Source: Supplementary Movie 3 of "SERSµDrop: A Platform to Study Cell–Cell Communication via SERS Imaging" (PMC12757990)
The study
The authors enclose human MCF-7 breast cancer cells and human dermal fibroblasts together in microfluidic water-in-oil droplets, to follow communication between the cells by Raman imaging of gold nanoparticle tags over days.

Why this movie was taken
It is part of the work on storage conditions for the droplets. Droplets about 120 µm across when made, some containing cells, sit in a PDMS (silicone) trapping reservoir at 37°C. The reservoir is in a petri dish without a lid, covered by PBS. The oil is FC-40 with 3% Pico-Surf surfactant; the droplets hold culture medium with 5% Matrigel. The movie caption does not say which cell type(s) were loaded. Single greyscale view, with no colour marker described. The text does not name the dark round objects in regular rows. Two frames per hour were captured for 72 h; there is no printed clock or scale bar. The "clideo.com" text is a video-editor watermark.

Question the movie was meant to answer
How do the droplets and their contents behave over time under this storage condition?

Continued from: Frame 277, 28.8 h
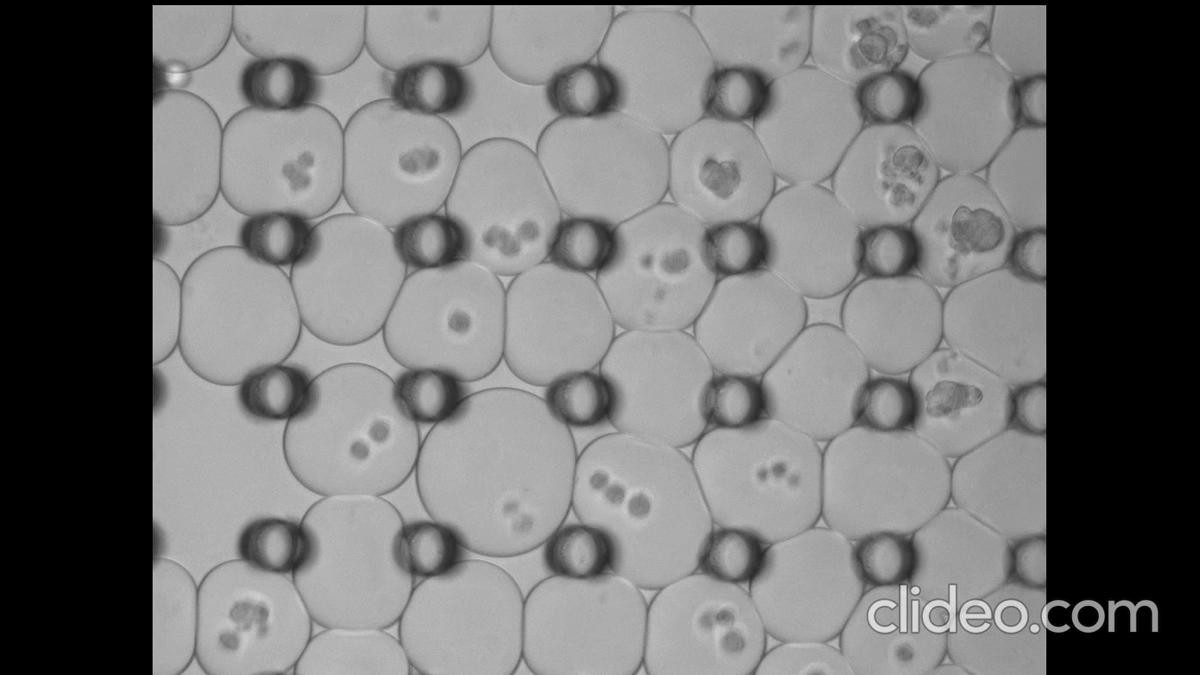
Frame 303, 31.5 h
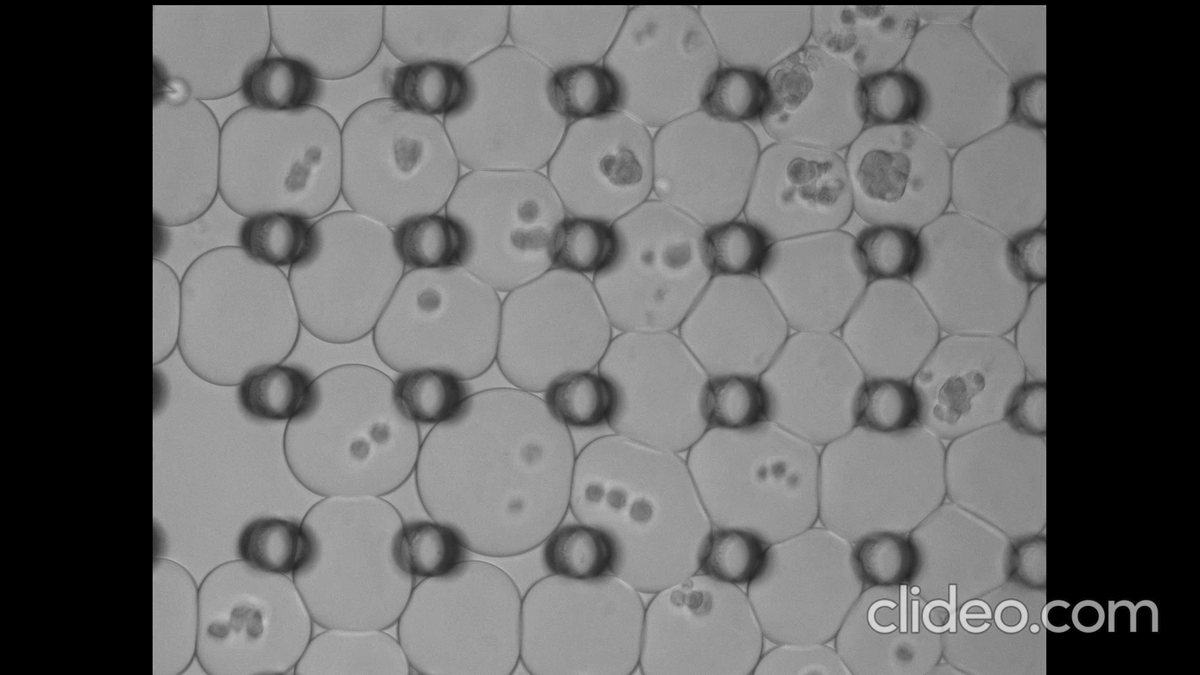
Adhesion differs sharply between compartments. In the largest droplet, the pair, touching at 28.8 h, separates by more than two cell widths by 29.4 h and stays apart, although its droplet barely moves. Those cells were therefore not firmly bound; internal flow or cell activity could have parted them. By contrast, the aggregate near the right edge tumbles while its protruding lobe stays attached, and the large mass above it turns and looks rounder as loose particles shift around it. Firm cell-cell junctions are likely there, but rounding could be just a new viewing angle. A mass near the top right does neither consistently: it opens into separate lobes by 29.8 h and sits as a clump beside its post again by 31.5 h.

Packing continues after the inrush in steps, mainly by 29.4 h and again by 31.1 h. The droplet with the smaller lobed aggregate is squeezed out of line, then slips into a gap farther along. The surfactant films still resist fusion.

The lone cell drifts about one cell width across its deforming droplet, whereas the small dark trio hardly changes. I see no clear division, spreading or droplet shrinkage.

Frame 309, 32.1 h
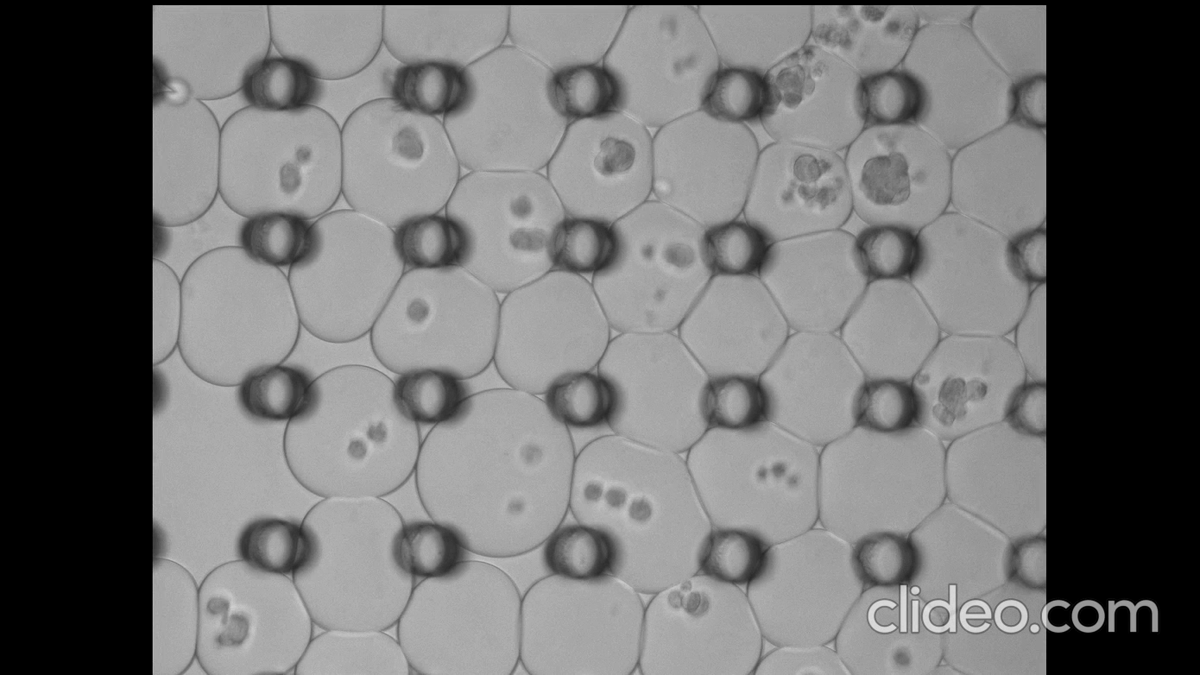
Cell groups turn inside droplets that have almost stopped moving, so droplet sliding is not needed to reorient them. The crowded droplet's clump swings from a sideways to an upright arrangement and regroups, the smaller lobed aggregate presents a new face, and the lone cell drifts about half its width. The large mass near the right edge changes from a rounded to a more angular, knobbly outline, so its rounding at 31.5 h was probably a viewing angle rather than compaction. The aggregate below it turns with its lobe still attached, again fitting firm cohesion.

By contrast, the separated pair in the largest droplet, the three-cell row, the small dark trio and the four-cell group in the bottom row hardly change. This patchwork favours local internal flow or cell activity. I earlier leaned on single-step changes as signs of a shared disturbance, but with half an hour between images, unrelated movements would also appear together. I see no clear division, droplet fusion or volume change.

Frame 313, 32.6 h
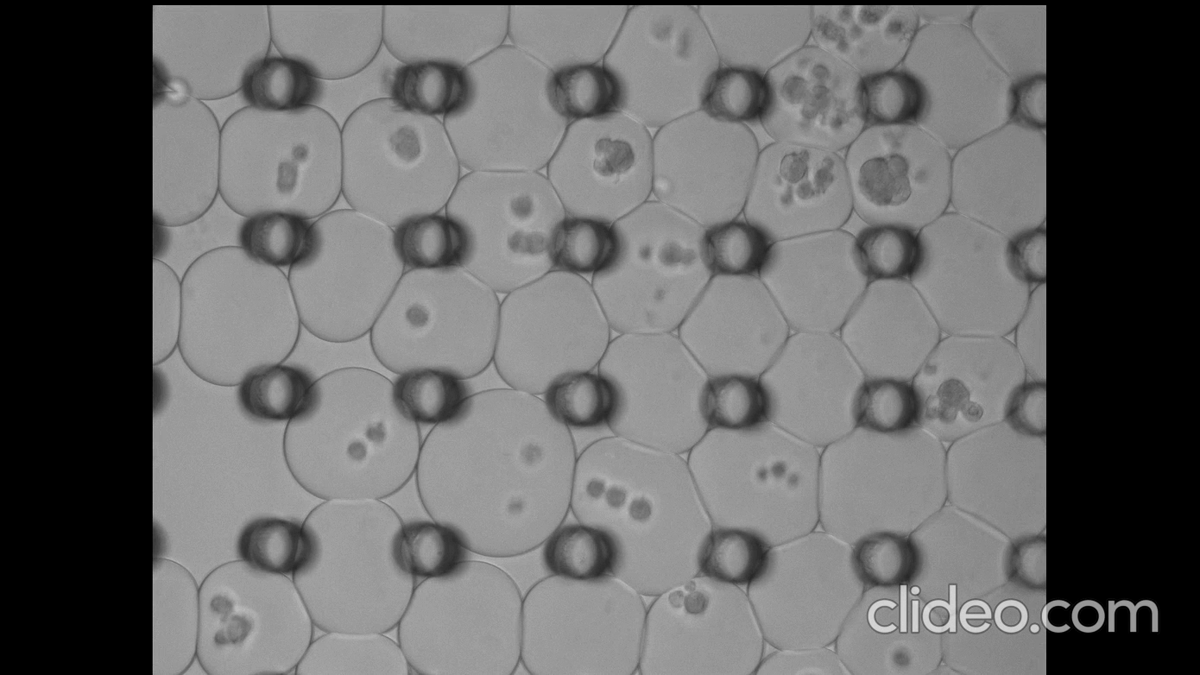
Large clusters in these droplets are not all equally cohesive. Near the top right, a mass that sat as a dense clump beside a post, trailing loose cells, now lies across the droplet centre as a looser, many-lobed group. It may have come partly apart or simply tipped to reveal separate cells; either way, a compact profile alone cannot establish a mature spheroid. The large mass below it stays compact as it turns and shows rounded lobes along one side, fitting firmer junctions. The aggregate near the right edge re-presents its lobes around a rounder core without visibly shedding cells.

In the trio with the merged outline, the broad profile opens again into overlapping lobes, further supporting stacking over fusion. Yet the separated pair, three-cell row, small dark trio and lone cell barely change, and droplets scarcely move. Local internal flow or cell activity therefore remains likelier than droplet sliding as the driver. I see no clear division, droplet fusion or volume change.

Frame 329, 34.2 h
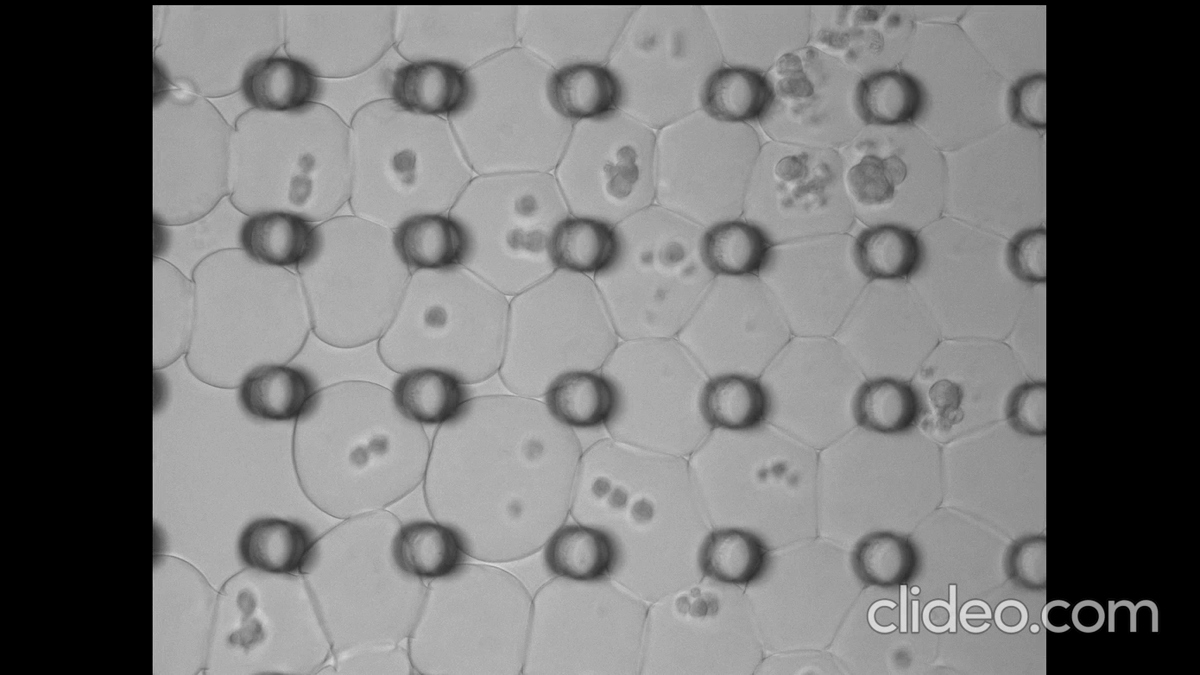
The emulsion now settles into a tighter foam. From about 33.7 h, droplets on the vacant-trap side slide back toward the incoming side, while some near the opposite edge shift slightly to meet them. Neighbours press into sharper polygons without fusing, and the oil pockets at their junctions narrow, so oil is probably being lost or drained from between them. Thinner-looking walls may be partly focus, and droplet widths do not clearly change, so water loss is not shown.

The smaller lobed aggregate opens by 33.4 h and becomes an elongated, lobed chain by 34.2 h, so its contacts are looser than its compact profile suggested, although tipping could contribute. The looser mass near the top right moves back beside the post by 33.4 h, with particles trailing, so its spread at 32.6 h was at least partly reversible. The large mass turns with its lobes attached, still fitting firmer junctions.

The pair beside the vacant trap closes into contact, whereas the separated pair stays apart. I see no clear division.

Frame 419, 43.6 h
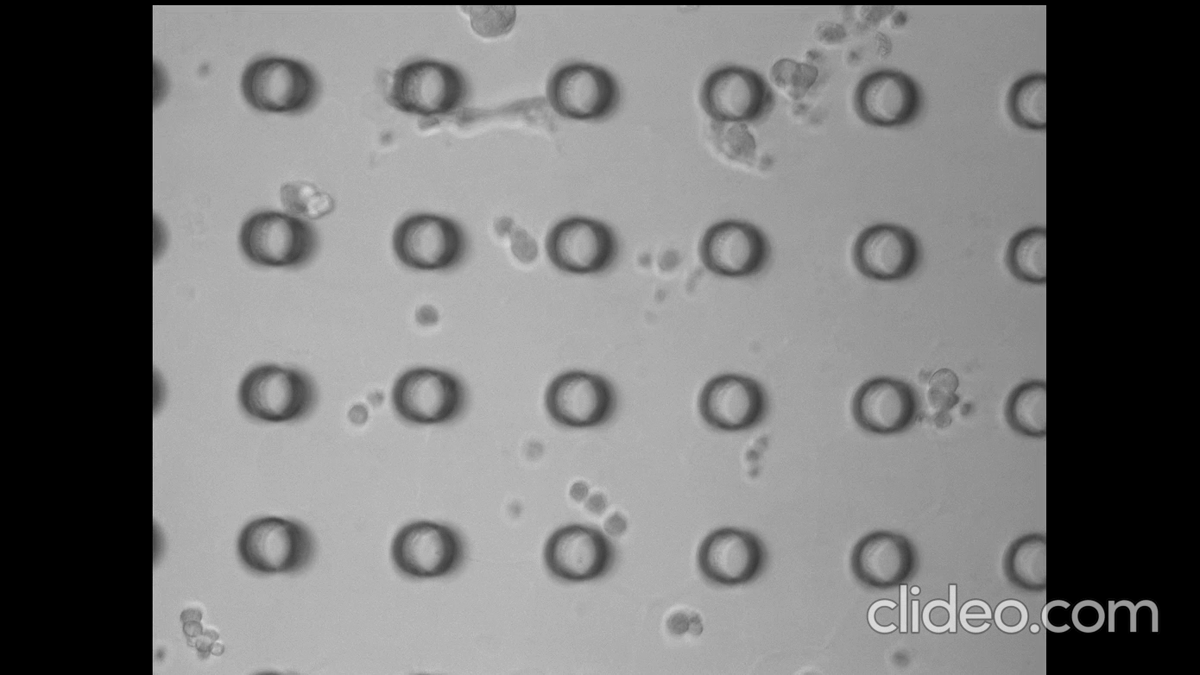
The compartments lose their visible walls as oil disappears between them, and some cultures meet. Oil pockets at the junctions shrink away by about 36 h; walls fade first on the incoming side by 35.8 h and last near the vacant trap, where traces persist at 38.9 h. By 42 h none can be seen. The movie's caption attributes the change to oil loss, which fits. Fading alone could mean films too thin to see, but some films evidently ruptured: in the upper rows the large mass meets its neighbour's looser group by 35.4 h, then drifts past several posts along the top edge, and the two-lobed group joins the leftmost trio by 38.6 h. The looser group stays behind as a flattened patch on a post from 36.9 h, through attachment or collapse.

Both travellers turn bright inside as they cross. The large mass darkens again by 38.1 h, so refraction or height explains it better than injury; the two-lobed group stays bright.

The smaller lobed aggregate also crosses a border and by about 40 h has become a strand between two posts, perhaps by cell attachment and pulling, or as stretched matrix and debris. The lone cell and separated pair stay put, arguing against strong bulk flow. Viability remains untested.

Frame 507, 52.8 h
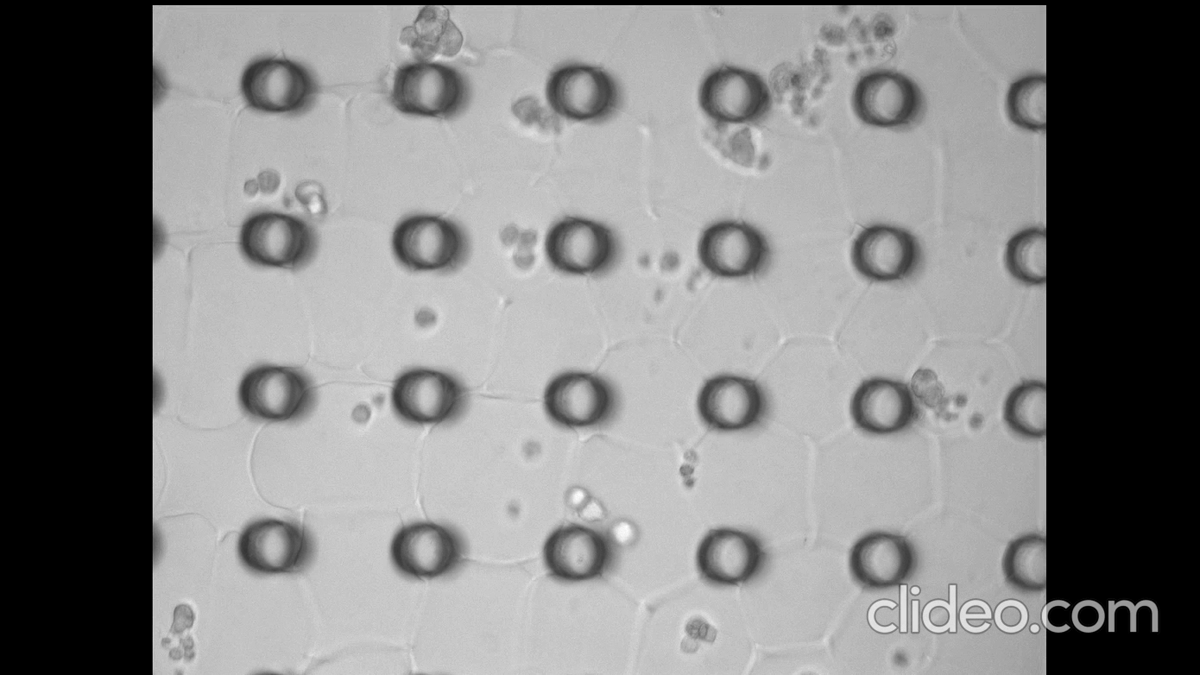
The compartment network becomes visible again. Faint borders return by 44.6 h and by 52.8 h form polygons around the posts. They follow the network seen at 35.8 h to within a few hundredths of a droplet width, but now look bright instead of dark. Most compartments therefore probably kept their outlines while contrast passed through zero, through altered refraction, oil redistribution or focus; residual surfactant or Matrigel could also trace old boundaries. Some borders end freely, so local rupture remains likely.

The strand between posts releases between 44.6 and 45.6 h and shortens over about 2 h into a lobed clump at one post, which suggests tension, in cells or in elastic matrix. The three-cell row, beside a bottom-row post, turns bright at 45.2 h and stays so while neighbours stay dark, perhaps through injury or contact with oil. The small dark trio drifts about half a droplet width and halts at a border by 49.4 h, as if still confined.

The mass near the top right breaks into pieces by 49.4 h, the right-edge aggregate sheds small bodies by about 52 h, and the large mass at the top edge turns from smooth to lobed. Weakening adhesion or cell death could explain this, but viability is untested.

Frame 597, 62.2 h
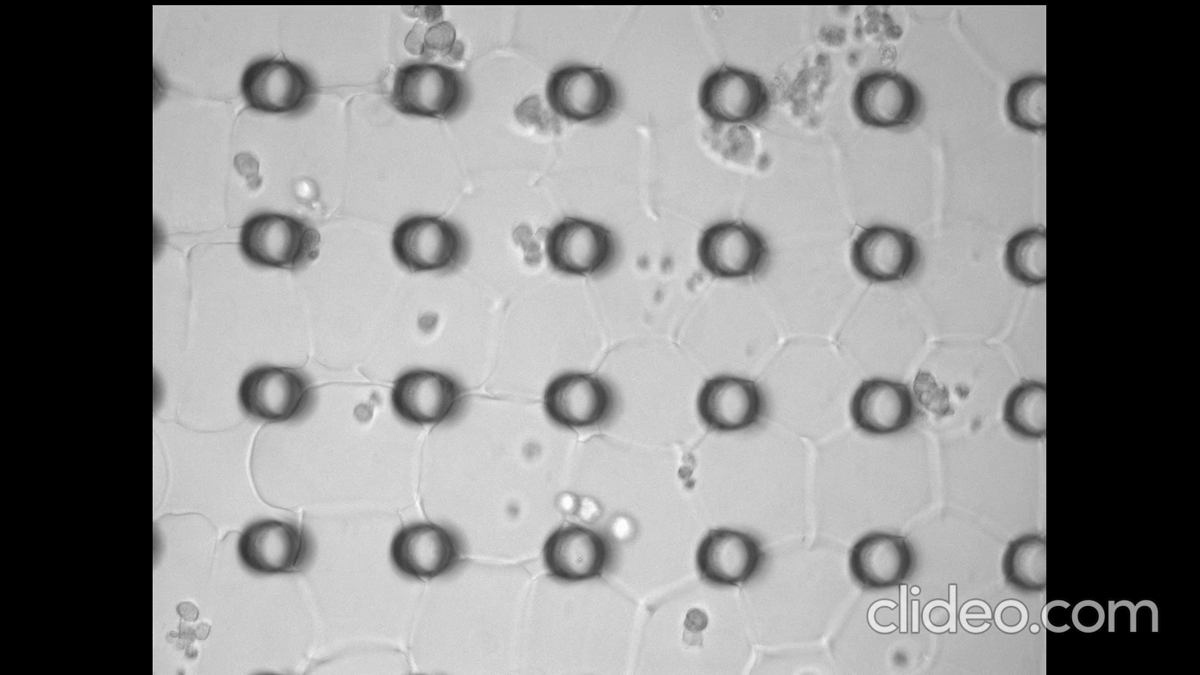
The compartment network stabilises: over these nine hours borders grow more distinct while their junctions stay in place, so nothing suggests fresh collapse. Some previously faint borders can be followed farther, which fits surviving films whose contrast is rising, perhaps through oil redistribution or water loss. A few still end freely, so complete sealing is not shown.

The right-edge aggregate keeps tumbling, fanning into several lobes at 57.5 h and lying elongated by 60.6 h. Its small satellites stay nearby within the same polygon and do not increase, weakening my idea at 52.8 h that it was falling apart. The large mass at the top edge does loosen, from a lobed body into distinct rounded cells that stay in contact, so even a cluster that travelled as one unit loses its smooth outline. Elsewhere, the bottom-row group restacks, while the lone cell and separated pair barely move; local cell activity or flow could explain this contrast.

Near the upper-left post, a partly bright group separates: one body is fully bright by about 55 h, while a dark companion slips around the post by about 59 h. Lensing of a cell entering low-index oil could cause this brightness, but injury remains possible. The earlier bright trio stays bright. No clear division appears.

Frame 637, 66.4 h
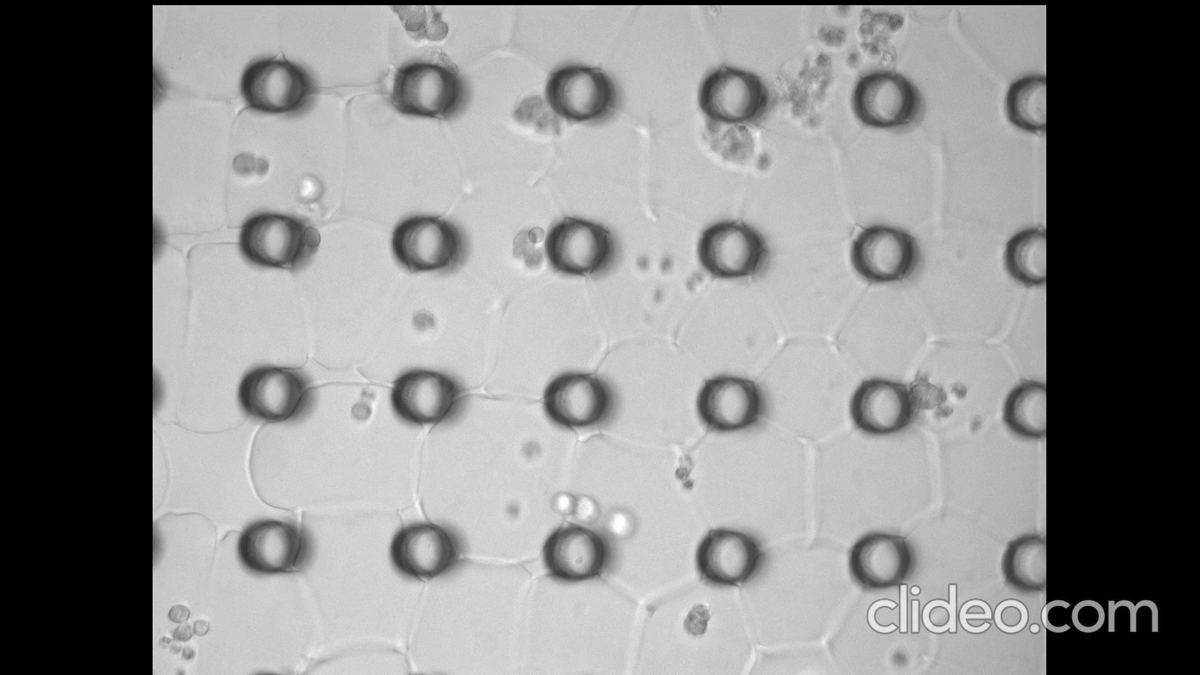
The compartment network now looks static, with borders and junctions holding their places, so remodelling is confined to the cells. In the group beside the third full post of the second row, the body nearest the post, already pale-rimmed at about 61.5 h, swings clear of the post by 63.6 h and shows as a round, sharply outlined ring by 64.8 h. It persists to 66.4 h, shifting along the clump. Because a body already occupied that place, this is probably one of the group's own cells swelling or losing contents, or a large membrane bleb, which would suggest stress or injury after nearly three days on sealed-in medium. A vacuole, or a cell or oil droplet turning into focus, could look the same, and viability is still untested.

Elsewhere, contacts keep rearranging. The upper-left pair turns to lie side by side without separating, the bottom-row group near the right half restacks into one knobbly profile, and the right-edge aggregate rounds up with its satellites still close. The top-edge mass draws away from its post by about 65 h, leaving a small residue on it. The bright cells stay bright, so that change looks lasting. I see no clear division.

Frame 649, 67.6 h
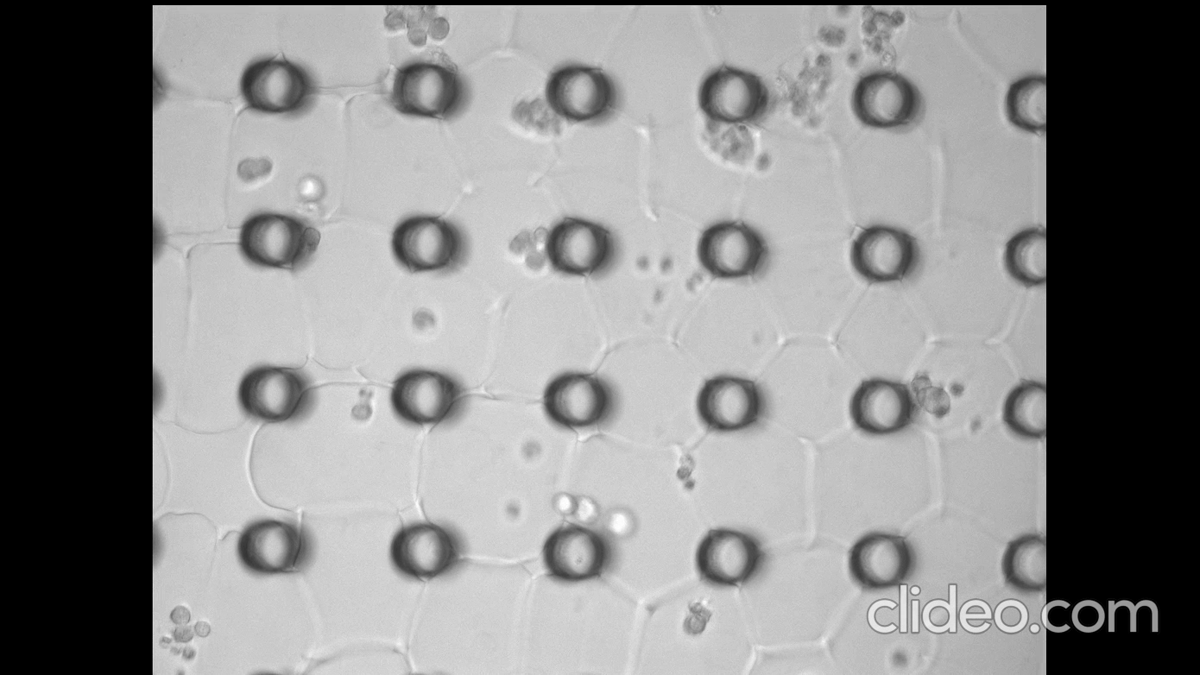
Late in storage, the cells still rearrange while the compartment borders stay fixed, so the remodelling is local to each group. The right-edge aggregate changes mainly between 66.8 and 67.0 h: small bodies along its outer side stop being separate and its core turns into a smooth lobe beside a knobbly part. They may have rejoined the mass or slipped behind it; two farther satellites stay put, again arguing against steady break-up.

Other groups loosen. The top-edge mass opens into a grape-like cluster of distinct round cells still in contact. The group with the pale sphere spreads into separate lobes from about 67 h, with a pale rounded body still present, so bleb, swollen cell and vacuole all remain possible. Weak adhesion or simple tipping would fit both.

Around 67 h a thin, bright thread briefly links the bottom-row group toward its post, perhaps a cell process, matrix strand or oil film. The bright cells are unchanged, and I see no clear division.

